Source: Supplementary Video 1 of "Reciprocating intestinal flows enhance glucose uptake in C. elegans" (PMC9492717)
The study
The authors film movement of gut contents during the defecation motor program (DMP), a periodic set of muscle contractions repeated about every 45 s in healthy wild-type worms, and measure uptake of fluorescent glucose by intestinal cells. They compare wild type (N2) with three defecation mutants: unc-16(e109), egl-8(sa47) and exp-1(sa6).

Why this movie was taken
It is part of the visualization of intestinal flow during the DMP. It shows one live L4 or young adult worm in M9 buffer with 1.0 µm fluorescent particles (white) and OP50-1 food bacteria, under a coverslip. The strain is not labelled; from the file order it is probably N2, but this is unsure. Single panel, upright DIC microscope, 20x objective, particle fluorescence visible in the same image. Recordings were about 45 s at 60 frames per second; no clock is printed and playback speed is not stated. The scale bar is unlabelled, probably 100 µm as in the matching figure.

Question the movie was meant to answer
Do the particles in the intestine move during the DMP, and if so where, in what direction, how fast and how far?

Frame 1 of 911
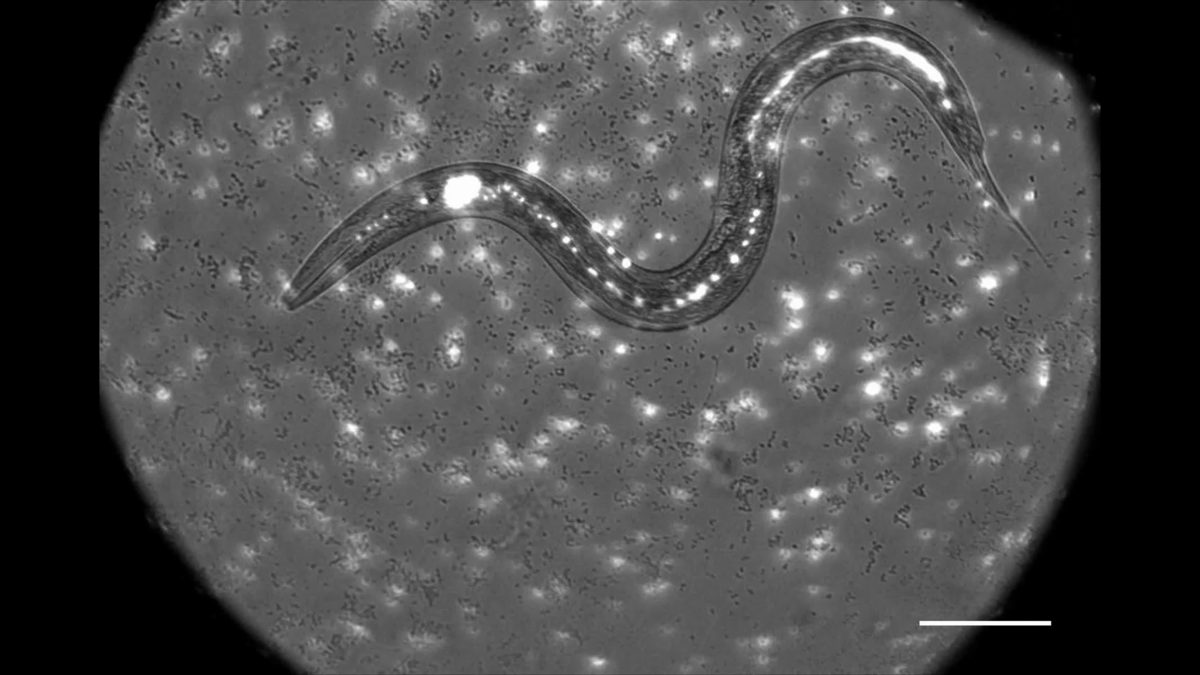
The worm's gut is a single tube: the pharynx at the blunt head end pumps in bacteria and beads, and 20 epithelial cells enclose the intestinal lumen that runs to the anus, just ahead of the tapering tail. The intestine has almost no muscle of its own, so its contents depend on pharyngeal pumping and on the DMP. From other work, a calcium rise in the intestinal cells, starting posteriorly, times each cycle and triggers posterior body-wall contraction. Anterior contraction follows, and then GABA from AVL and DVB excites the enteric muscles through EXP-1 to expel waste. The indigestible 1 µm beads trace the lumen, so the movie can test whether these squeezes merely expel contents or also push them back and forth along the absorptive surface.

At this moment the gut is loaded but unevenly filled. A few beads lie along the pharynx, a dense mass sits probably in the anterior lumen just behind it, beads line up in single file through the narrow midbody lumen, and a long continuous column occupies the posterior intestine. The worm has clearly been feeding and retains material ahead of the anus. It is probably between motor programs, but one frame cannot establish the phase of the cycle or any flow.

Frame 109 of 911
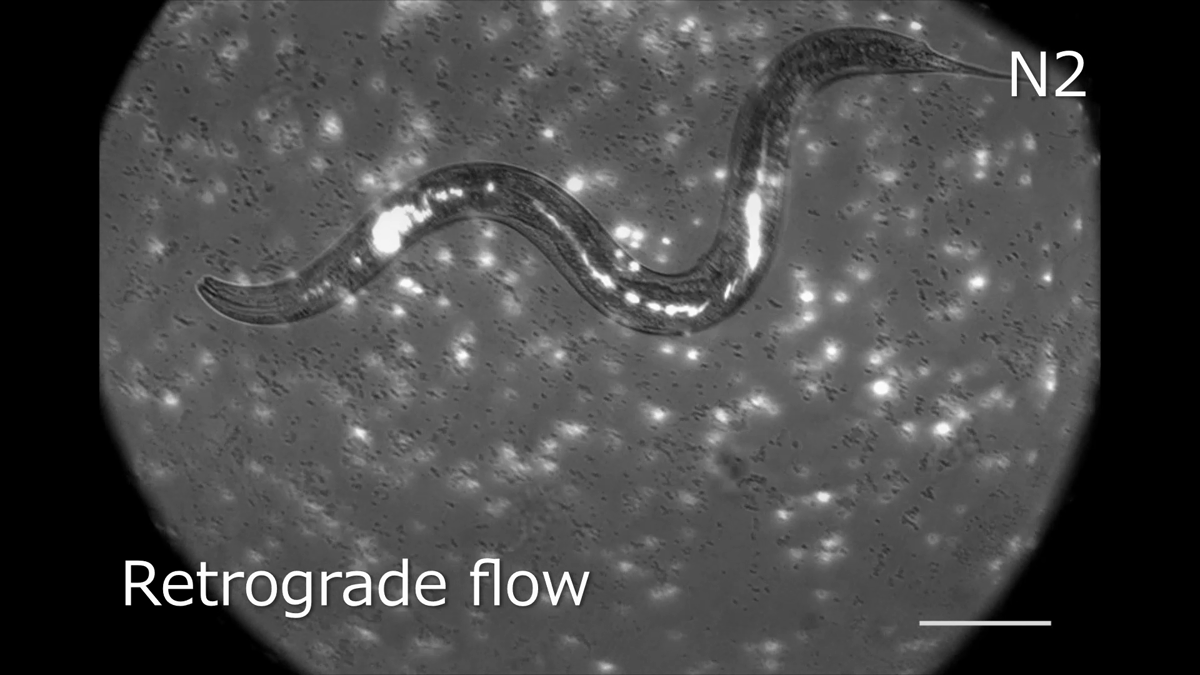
The gut is now driving its contents headward, against the usual direction of transit. The on-screen label identifies the worm as wild-type N2. Beads in the anterior midbody lumen run forward and pile up behind the dense anterior mass, briefly leaving a gap. The long posterior column follows, its rear moving about 155 to 170 µm away from the anal end if the bar is 100 µm, and streaming into the midbody. The column shifts much farther than the worm crawls, while the anterior mass holds its place behind the pharynx, so this is flow within the lumen. It is under way almost from the first frames, so the worm was already starting a motor program.

The expected pump is the posterior body-wall contraction. In other work, protons released from the intestine during the calcium rise activate PBO-5/6 channels on the overlying muscle (PMC9374441), squeezing the tube from behind. Here, however, the distance from pharynx to anus shortens only gradually and by about 2%, so no sharp contraction is seen, and a squeeze without much shortening or a contribution from crawling bends remains possible. No expulsion is evident, so the anus was probably closed, and the pharyngeal-intestinal valve probably dams the front.

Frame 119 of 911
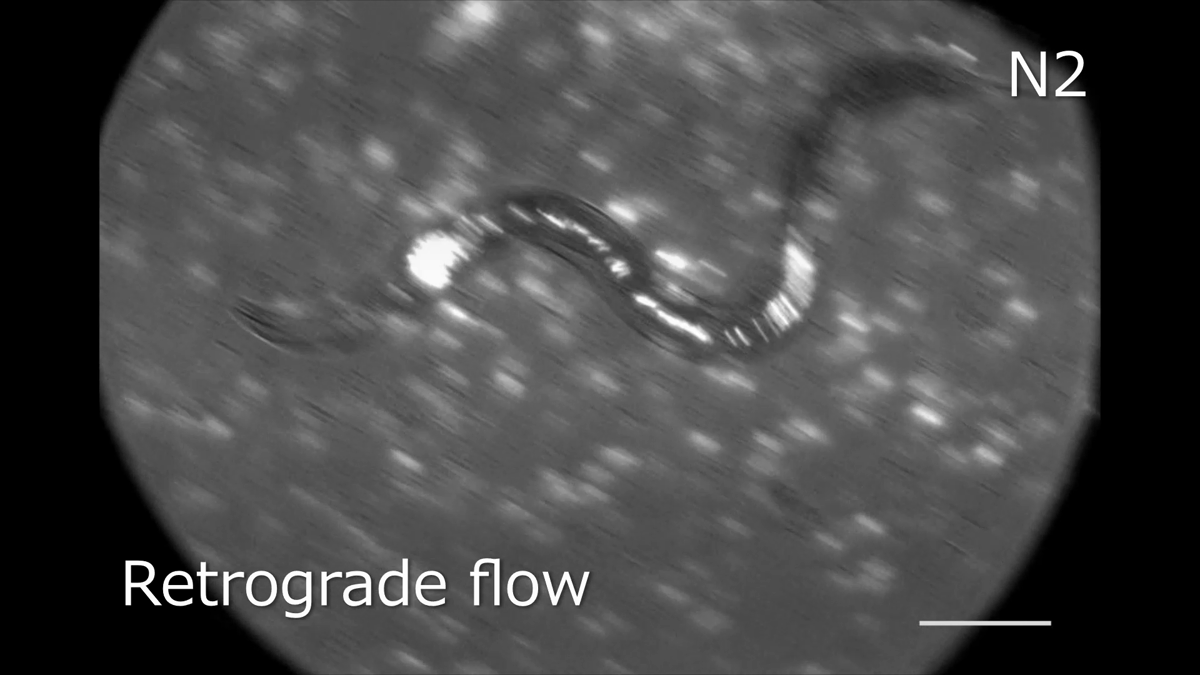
The midbody and posterior gut keep driving their contents headward, so the retrograde push was still under way. The worm and the outside beads are displaced together, mostly a shift of the whole field, but the lumen beads depart from that shift. The midbody file advances roughly 20 to 40 µm along the gut, if the bar is 100 µm, and closes on the beads ahead of it. The front of the posterior column loosens into separate beads as it feeds around the bend.

The anterior mass moves only with the field, so beads are still being compressed toward a region that does not yield. Such a rapid advance fits a pressure pulse from muscle better than slow bulk transit, probably posterior body-wall contraction, though blur hides any shortening of the tail region. The brief standstill at the start is a repeated image, since the outside bacteria also stop, not a pause in the motor program. No expulsion is visible.

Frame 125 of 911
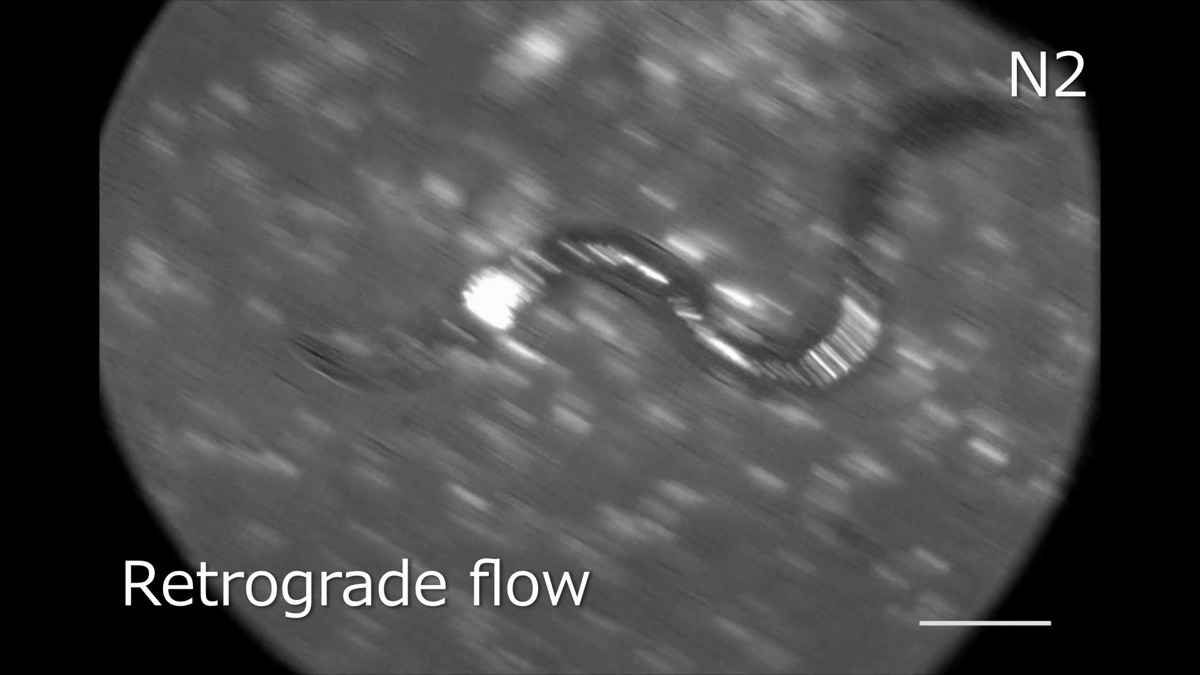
The wild-type gut is still pushing its contents headward, and the push fades with distance along the tube. Measured against the outside debris, which drifts with the whole field, the midbody beads advance about 20 to 30 µm, if the bar is 100 µm. They cross the narrow stretch that had separated them from the file ahead. The posterior column follows: its rear moves farther from the anus, and its front rounds the bend, filling most of the space behind the midbody file. Beads just behind the pharyngeal end and the dense anterior mass barely shift.

Contents displaced from behind are therefore packing into the middle and anterior lumen. Probably the soft epithelial tube widens to take some of the fluid, though its width is too blurred to measure. Posterior body-wall contraction remains the likely pump; a crawling bend could contribute. The uneven advance reflects repeated playback images, not pulsing muscle. Neither expulsion nor backflow is visible yet.

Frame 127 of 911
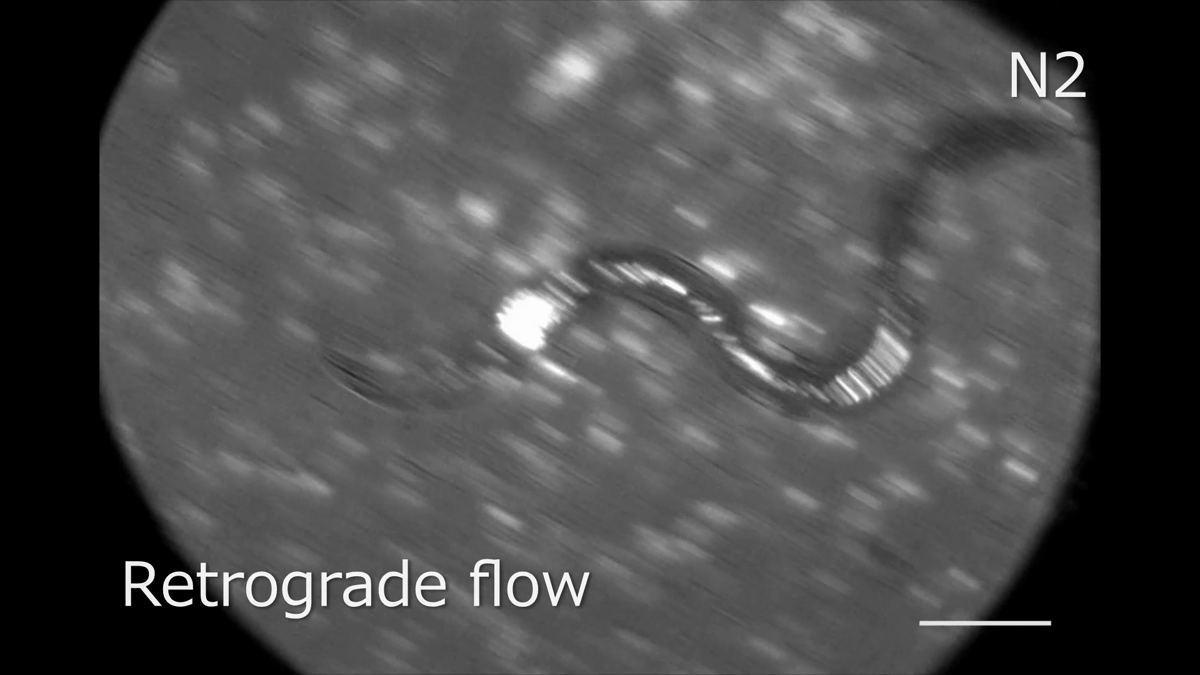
The gut is still moving its contents headward, and the beads ahead are now being compressed. Corrected for the drift that carries worm and debris together, the rear of the posterior column moves about 8 µm farther from the anus. The midbody beads advance about 6 to 10 µm, if the bar is 100 µm. The file nearest the head advances more at its rear than at its front, so it shortens slightly, though streaking makes this approximate. A few beads cross the narrow stretch singly, and the dense anterior mass does not yield.

The body's curves hardly change over this interval, which weakens the idea that a crawling bend drives the flow. A posterior squeeze probably sustains it, either ongoing contraction or pressure still relaxing; the tail is too blurred to tell. With the front end dammed, fluid probably spreads into the anterior lumen while beads crowd behind. Neither backflow nor expulsion is visible.

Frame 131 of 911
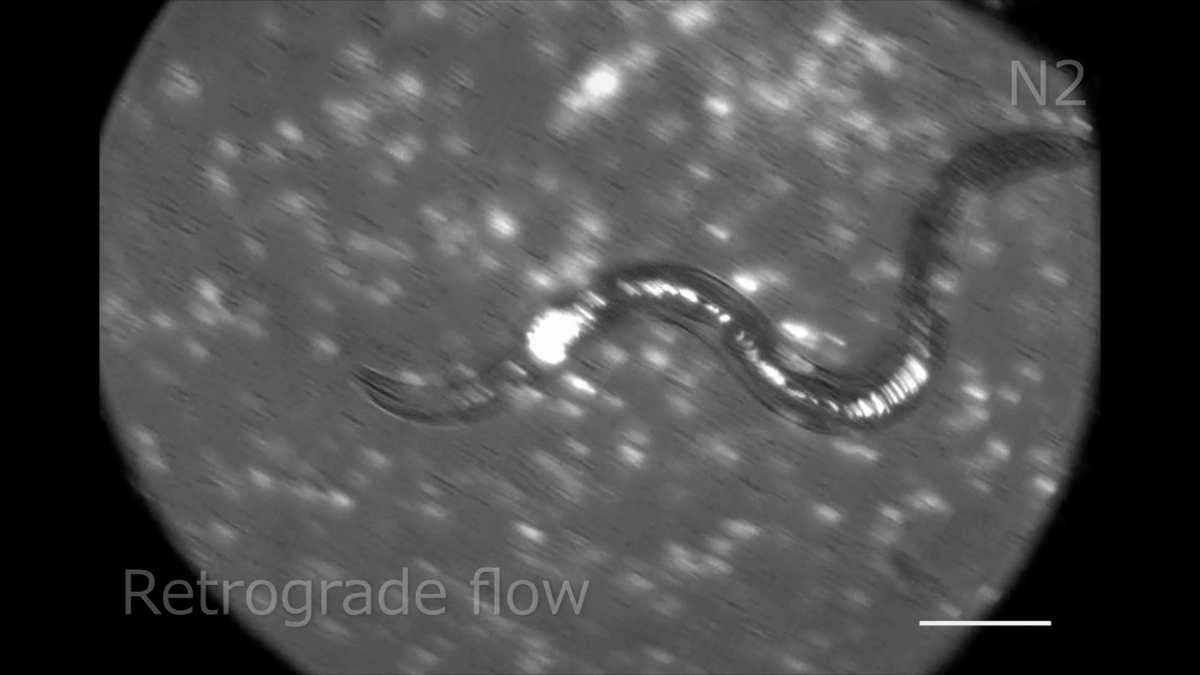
The gut is still sending its contents headward at about the same pace. After allowing for the drift shared by worm and debris, the posterior column, the midbody beads and the file ahead each advance about 10 µm, if the bar is 100 µm, so the pressure has not visibly slackened. The anterior mass again moves only with the field.

With less motion blur, the posterior intestine shows no bead signal between the column and the tail region, so the stretch that was loaded at the start has been emptied forward rather than out through the anus. Its lumen has probably been squeezed narrow, or holds only clear fluid; the walls are too indistinct to decide. The body keeps nearly the same curves without measurable shortening, so any posterior squeeze is probably being held. The beads have not reversed, which would be the clearer sign of relaxation, and no expulsion is visible.

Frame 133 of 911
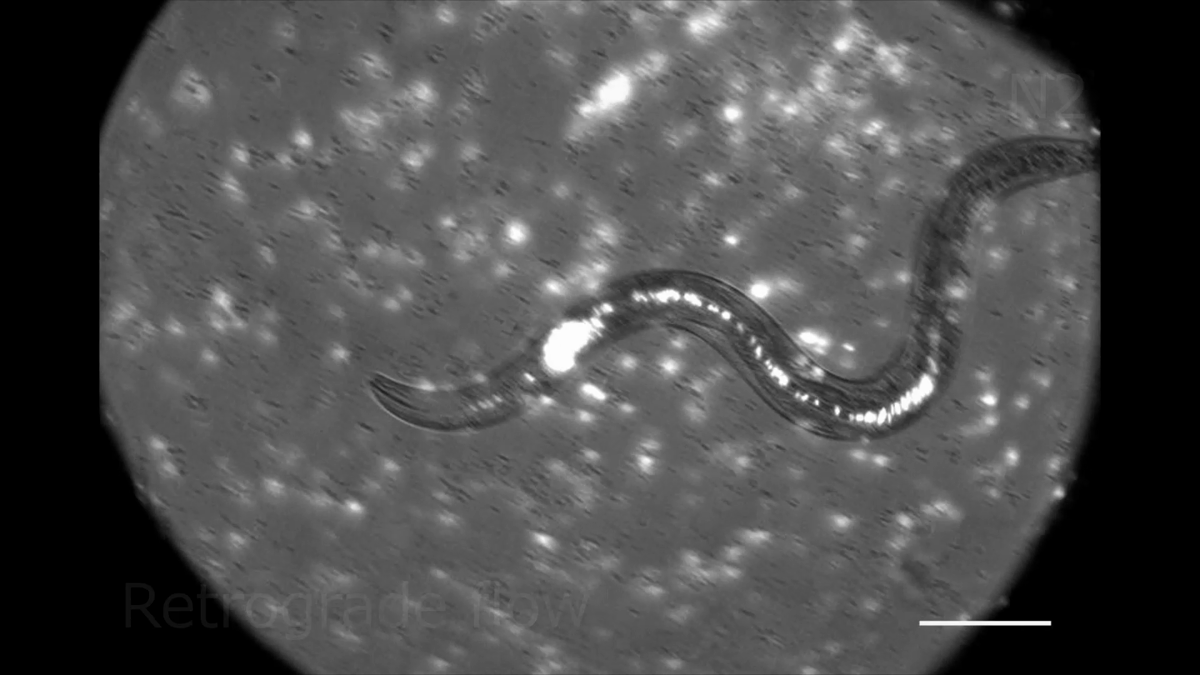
The gut is still in its headward push, and contents continue to pass from the posterior column into the anterior lumen. Against the debris drifting with the worm, the midbody beads and the file ahead advance about 5 to 10 µm, if the bar is 100 µm. The rear of the posterior column moves about as far. This nearly matches the previous step, so the push continues without reversal.

With blur reduced, beads form a sparse single-file chain across the narrow stretch, linking the midbody cluster to the file ahead. The lumen there is therefore open but narrow. The anterior mass again moves only with the field.

Intestine behind the column still lacks beads, and the body keeps its curves, which fits a held posterior squeeze; clear fluid there would look similar. The tail end has reached the edge of view, so expulsion cannot be firmly excluded.

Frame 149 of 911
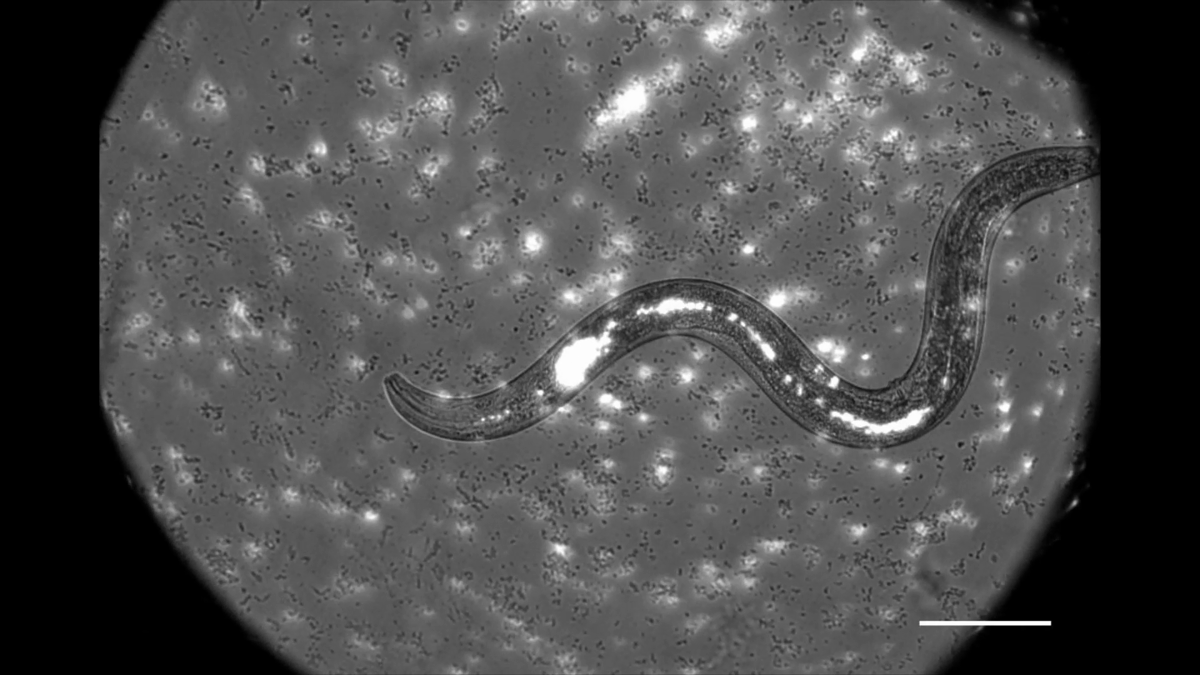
The gut is still driving its contents headward, and the push is sustained, slackening only slightly. The shared drift of worm and debris nearly stops, yet the midbody cluster keeps advancing, about 40 µm along the tube over this interval if the bar is 100 µm.

The posterior column follows by roughly 20 to 25 µm. The file behind the anterior mass shortens from its rear while its front barely moves, so beads pack against contents that still do not yield.

The body holds its curves while this flow continues, further weakening a crawling explanation and favouring sustained posterior pressure, probably from body-wall contraction. With blur gone, the intestine behind the column still shows no obvious luminal beads, consistent with a narrowed or clear-fluid-filled lumen. No backflow or expulsion is visible, though the tail remains at the edge of view.

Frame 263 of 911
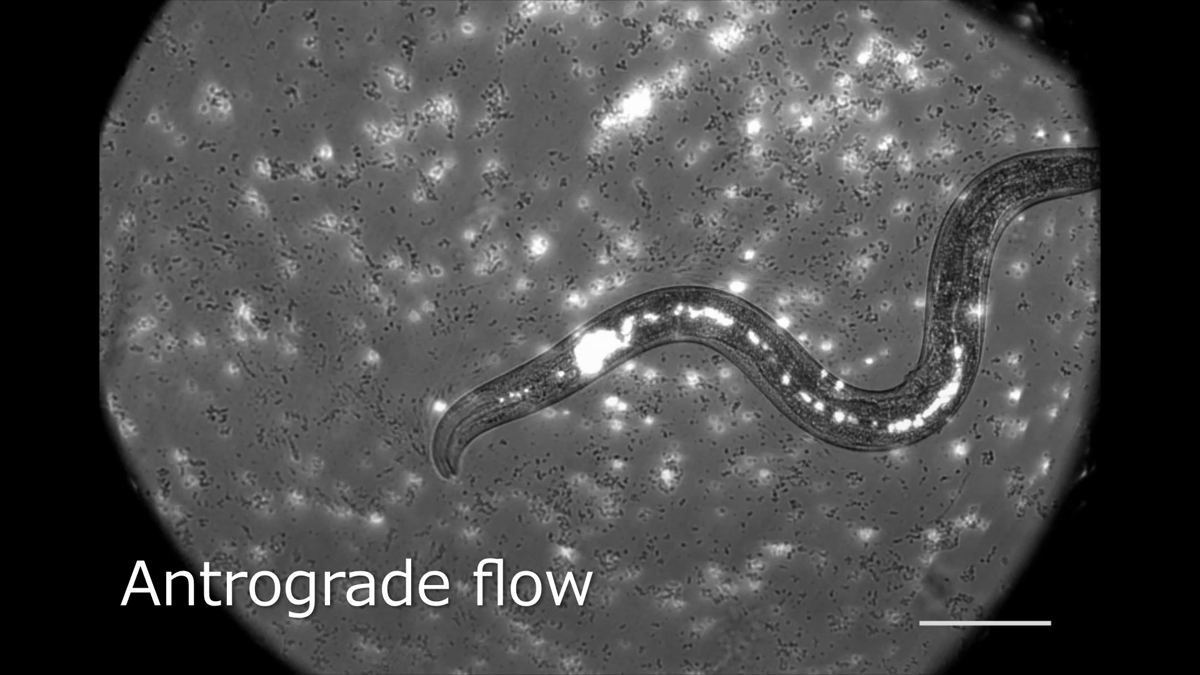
The gut first finished its headward push and then reversed, so its contents now run back toward the anus. Early in the interval, the posterior column cleared the bend and packed into the midbody. The anterior file compacted behind the dense mass, leaving a nearly bead-free stretch between them. Beads then streamed back through that stretch, and the anterior file loosened into a chain. The column moved back toward the emptied posterior intestine, its rear retreating roughly 75 to 80 µm along the gut if the bar is 100 µm.

Head and tail also slid backward by about 30 to 40 µm, but the retreat is measured along the body, so luminal flow reversed as the on-screen label says. Posterior body-wall relaxation probably reopened the tube, letting displaced fluid rebound. Anterior contraction could add a push, and the head's retraction is compatible with it, but head bending and backing obscure the test. The dense mass stays largely intact. With the tail out of view, expulsion cannot be judged.

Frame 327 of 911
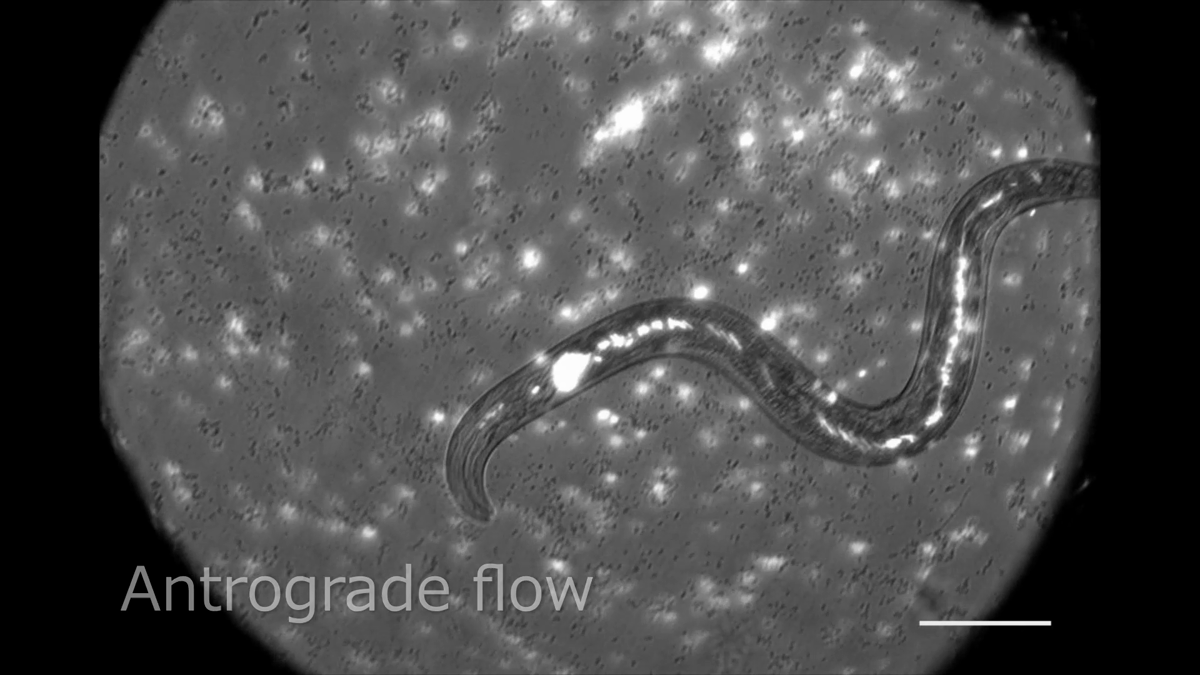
The gut now runs its contents tailward faster than before, in a second surge that follows a slower stretch. The midbody beads first creep back, then stretch into streaks while the debris outside stays sharp, so the speed belongs to the lumen. They empty most of the midbody behind the anterior file. The posterior column lengthens by about 70 to 80 µm, if the bar is 100 µm, and scattered beads travel farther still, almost to the edge of view.

Passive recoil after posterior relaxation should slow down, so this acceleration suggests that another force has joined it. Anterior body-wall contraction could be pushing from the front, or enteric muscle could have opened the anus and lowered pressure behind. The head bends and draws back slightly, but that does not distinguish them, and the tail is out of view.

The dense anterior mass shrinks and rounds at its rear, apparently releasing some beads into the file, yet most stays put. Anterior contents are therefore retained while midbody contents return to the posterior intestine.

